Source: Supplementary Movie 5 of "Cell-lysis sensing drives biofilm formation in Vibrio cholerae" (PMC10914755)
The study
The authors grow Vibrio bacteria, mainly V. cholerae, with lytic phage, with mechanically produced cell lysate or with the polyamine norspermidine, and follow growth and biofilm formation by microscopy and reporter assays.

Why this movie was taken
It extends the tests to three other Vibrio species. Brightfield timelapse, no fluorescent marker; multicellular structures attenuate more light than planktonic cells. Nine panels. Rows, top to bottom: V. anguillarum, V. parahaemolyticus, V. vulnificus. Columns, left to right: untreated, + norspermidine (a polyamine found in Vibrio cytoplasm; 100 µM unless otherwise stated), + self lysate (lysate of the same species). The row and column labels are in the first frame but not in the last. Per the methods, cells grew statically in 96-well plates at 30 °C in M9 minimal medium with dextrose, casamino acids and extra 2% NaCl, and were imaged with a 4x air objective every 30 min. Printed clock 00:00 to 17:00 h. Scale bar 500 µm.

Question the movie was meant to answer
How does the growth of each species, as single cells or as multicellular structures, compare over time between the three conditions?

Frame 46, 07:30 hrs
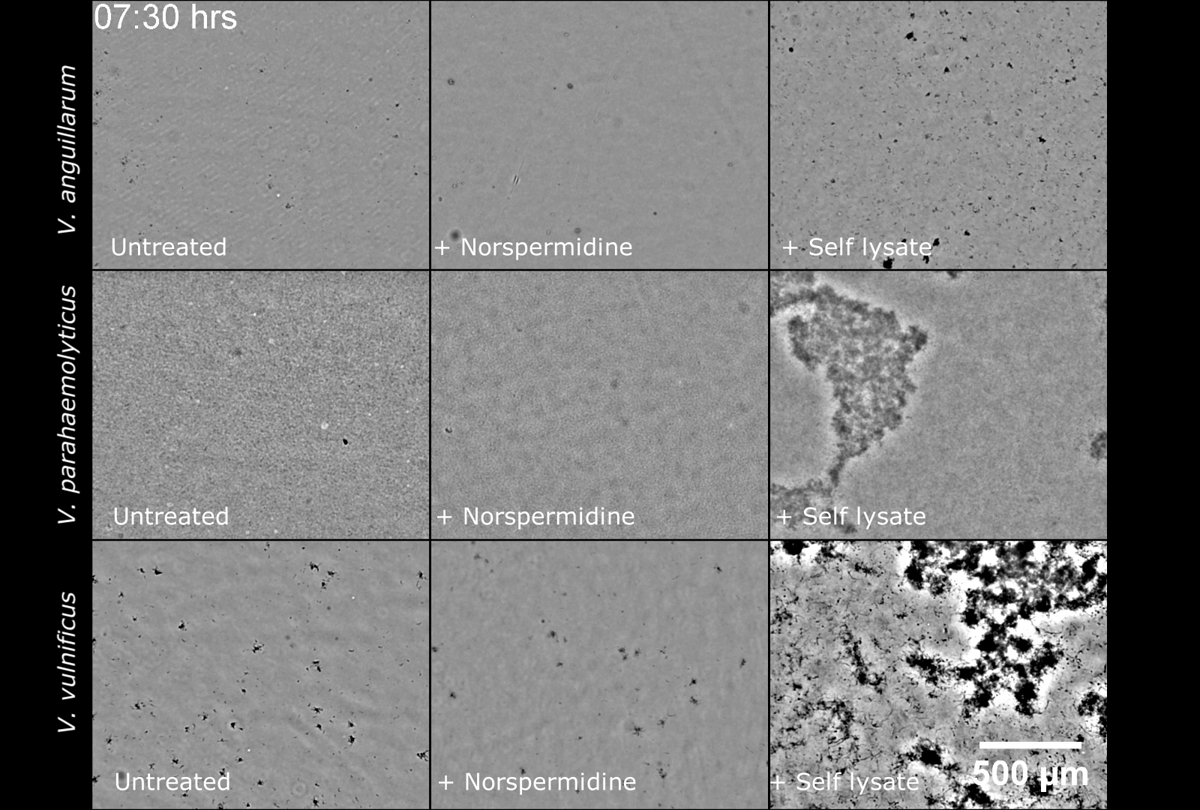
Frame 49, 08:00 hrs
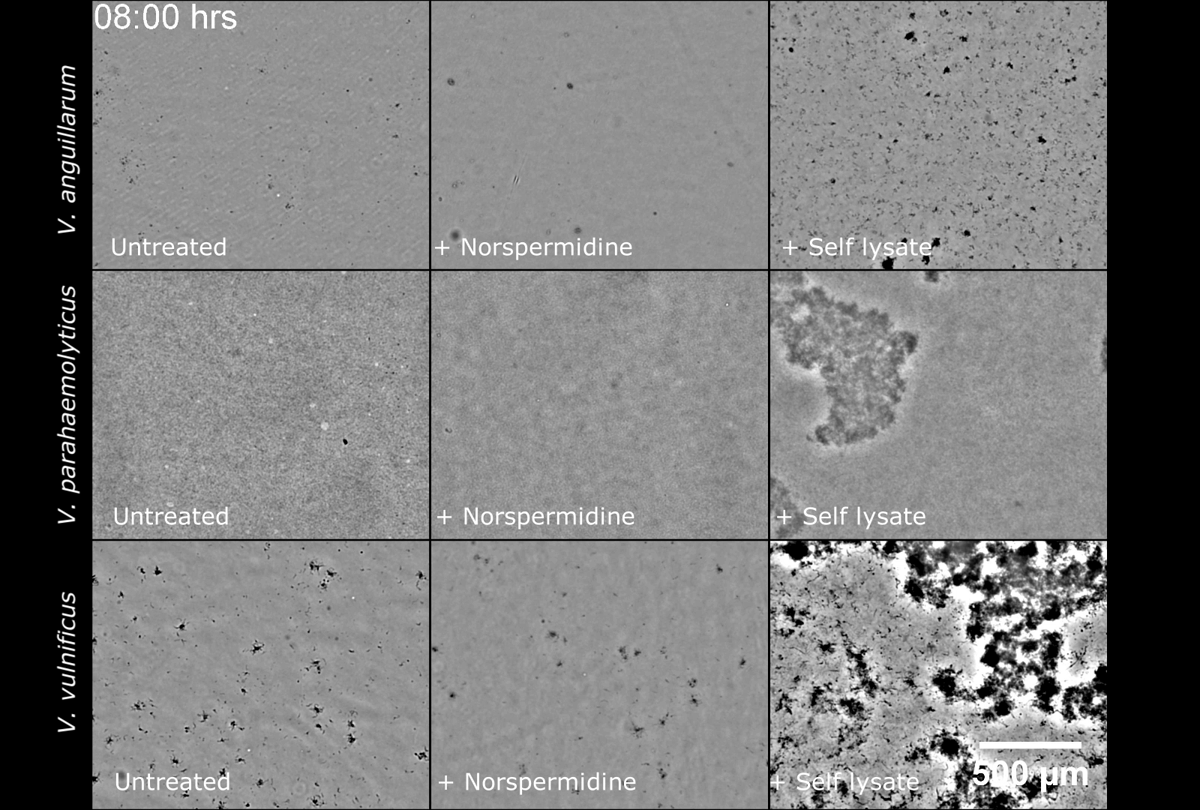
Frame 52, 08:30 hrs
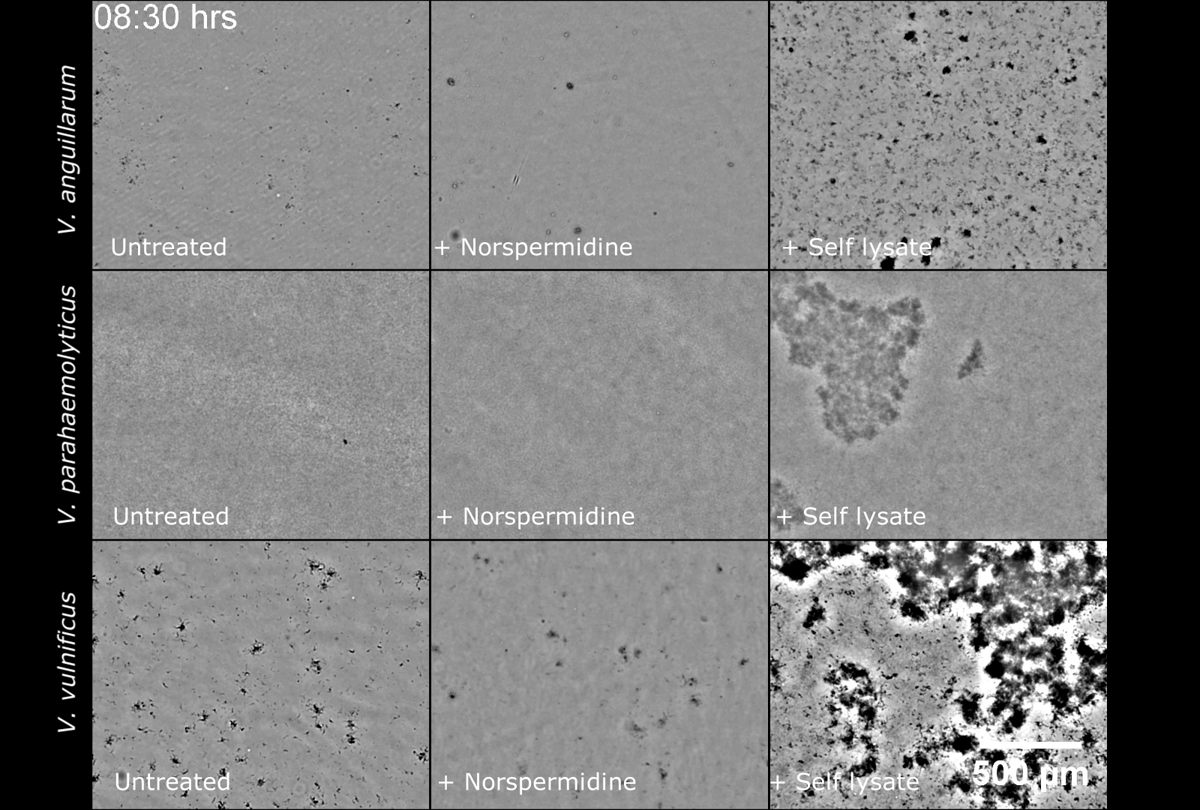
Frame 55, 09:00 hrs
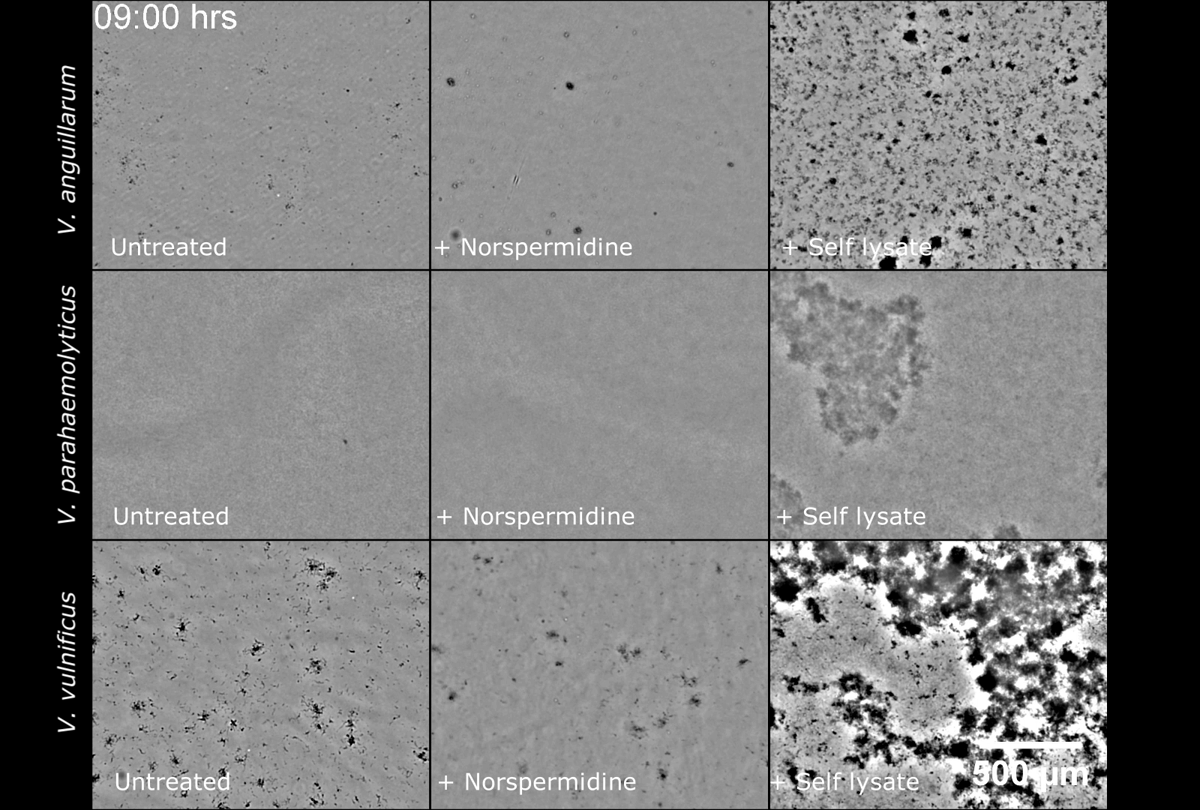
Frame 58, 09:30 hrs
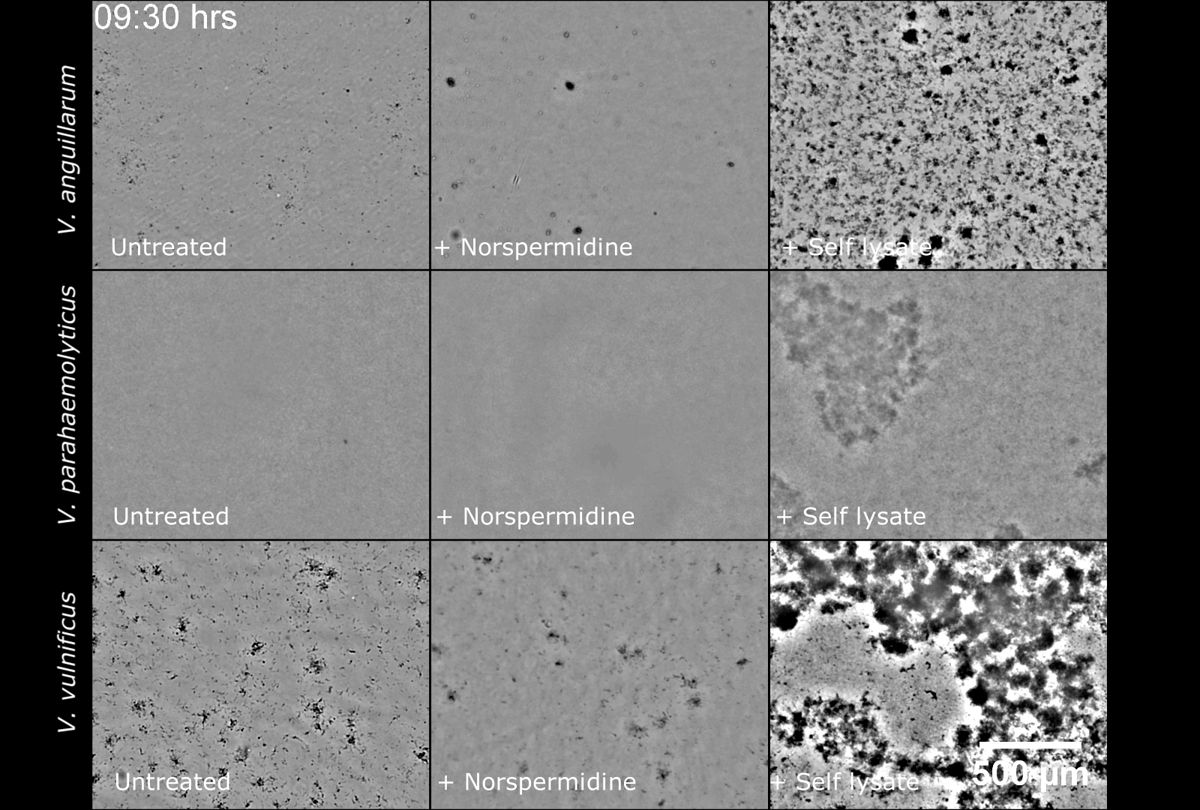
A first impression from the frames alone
Norspermidine makes few, compact, rounded colonies, while lysate makes a dense, irregular field. Seen: at 09:00-12:00 the norspermidine well has fewer specks than the untreated well, but those present enlarge in place into rounded clusters. The lysate well instead fills with many closely spaced, irregular colonies. By 17:00 the notes count about 60 norspermidine clusters wider than 35 µm, against fewer than 20 untreated. Inference: starting a colony and building a colony may be separable steps. Norspermidine would favour cohesion once a founder exists, while another lysate component raises the number of founders. Unequal starting particles in single fields remain a serious alternative.

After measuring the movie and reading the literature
Norspermidine enlarges colonies; "fewer" is probably focus blur
In one field per condition, a polyamine released by lysed cells goes with larger V. anguillarum colonies, as the paper's biomass data already imply, but the impression that it also makes fewer and rounder colonies is about what a slightly out-of-focus well would give.

The decisive tests are missing: the movie has one field per condition, no focus series, and no visible founders at time zero. What follows concerns these wells only.

Norspermidine colonies are larger. At 17 h, 62 of 117 objects are wider than 35 µm, against 18 of 61 untreated; 17 against 2 exceed 70 µm. The excess holds at a stricter threshold (40 against 8). Most of the 54 large clusters traced from 15 h grew where they appeared (median shift 3.6 µm), widening 9.9 against 5.6 µm/h. A few very large ones arrive or move after 13:30, so growth in place is not the whole story.

The 'fewer' part is insecure. The norspermidine well shows 57 specks against 273 untreated at 10 h. But 19 of 29 of its specks at 9 h are broad or ring-like, against 0 of 105 untreated. Blurring the untreated field by a 2.5 px disk gives 32, 56, 90 and 128 specks at 9 to 12 h; the real norspermidine values are 38, 57, 93 and 148. Thresholds 8 and 12 agree about as well. The same blur raises untreated solidity from 0.89 to 0.96 (norspermidine 0.94) yet leaves only 16 untreated large clusters at 17 h. So blur can imitate fewer and rounder, but not larger.

Several results speak against a purely optical account. Ten of 29 specks are not broad; a fixed mark in that well is compact; V. vulnificus with norspermidine is hardly blurred (9 of 63), although V. parahaemolyticus is (114 of 124); the simulated profile is narrower and lacks the ring; and at threshold 6 the match is poorer (58 against 126 at 9 h). Blur accompanies treatment, so specks lifted off the floor would look alike. I put the focus reading at about 70%.

The lysate contrast is confounded too. Its specks come earlier (413 against 65 at 7.5 h), but untreated reaches 635 by 12 h, near the detector ceiling. Its colonies lose roundness as they crowd, from 0.91 at 8.5 h to 0.79 at 10 h.

The paper already reports the norspermidine effect, the stronger lysate effect and a possible second component, with three replicates in Fig. 5A. Supplementary Fig. 8 shows untreated controls only. In V. cholerae, norspermidine is known to promote biofilm. Separable founding and building is not supported here, nor excluded.

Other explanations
1. Norspermidine acts on building and not founding, another lysate component on founding (about 12%). Against: counts equalise after blur matching, so no founder deficit is shown; lysate timing is confounded, since sharp untreated specks reach 635 by 12 h, near the detector ceiling of about 700. For: large-cluster excess without visible speck excess.

2. Treatment-related lift of specks off the plate floor, real biology that looks like blur (about 20%). For: blur in two of three norspermidine wells; mobile large clusters. Against: no such effect is reported; cannot be tested without a z-stack.

3. Unequal seeding (about 15% as contributor): 0-2 objects visible at time zero in any well, so seeding is unmeasured.

4. Merging makes lysate colonies irregular (about 70% for most of the contrast): solidity 0.91 at 8.5 h, 0.79 at 10 h. Against a complete explanation: size-matched early lysate objects are still less round than norspermidine ones before blur correction.

5. Nutrients or other lysate components: ΔnspC lysate raises biomass about 2.1-fold (Fig. 5A); not tested in this movie.

6. Display scaling alone for the large-cluster excess (under 5%): it holds at thresholds 60, 90 and 110.

7. Recruitment instead of clonal growth (about 15% for the largest clusters): some arrive suddenly; median shift of the rest is small.

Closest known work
Nearest opened: PMC10914755 (source paper, same movie). Same: norspermidine raises V. anguillarum multicellular biomass, lysate more, second component suggested. Left as new: only the split of biomass into colony number and size, from one field, with the number part not measurable.
PMC9578409 (opened, passages): V. cholerae; norspermidine with AI-2 gives larger, denser biofilms through MbaA, c-di-GMP, VpsR and rbmA. Other species; no founder/size split in the passages read.
PMC8079147 (opened, passages): 100 µM norspermidine strongly promotes V. cholerae biofilm and prevents dispersal. Other species.
Not opened, abstracts only: PMC5646818 (NspS/MbaA in V. cholerae), PMC7096442 (c-di-GMP and MSHA pilus attachment).
Not opened, not found by search: Tan, Dahl and Middelboe 2015, V. anguillarum phage and biofilm, cited in the review file.

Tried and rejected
Raw speck counts as founder numbers: depend on focus. Threshold 5: background detections too many (102 untreated at 2 h). Fixed marks as a focus reference: mixed, plane unknown. Gaussian 2 px: over-blurs. Plate-column blur as a general rule: V. vulnificus does not support it, so I withdrew it. Left-right focus gradient in the norspermidine field: 16 of 22 vs 3 of 7 broad, too few to use. Late lysate shape: crowded and faded by local normalisation. Movies 2 and 4: no norspermidine-only well; by eye V. cholerae forms discrete, often rounded clusters under V. anguillarum and other Vibrio lysates.

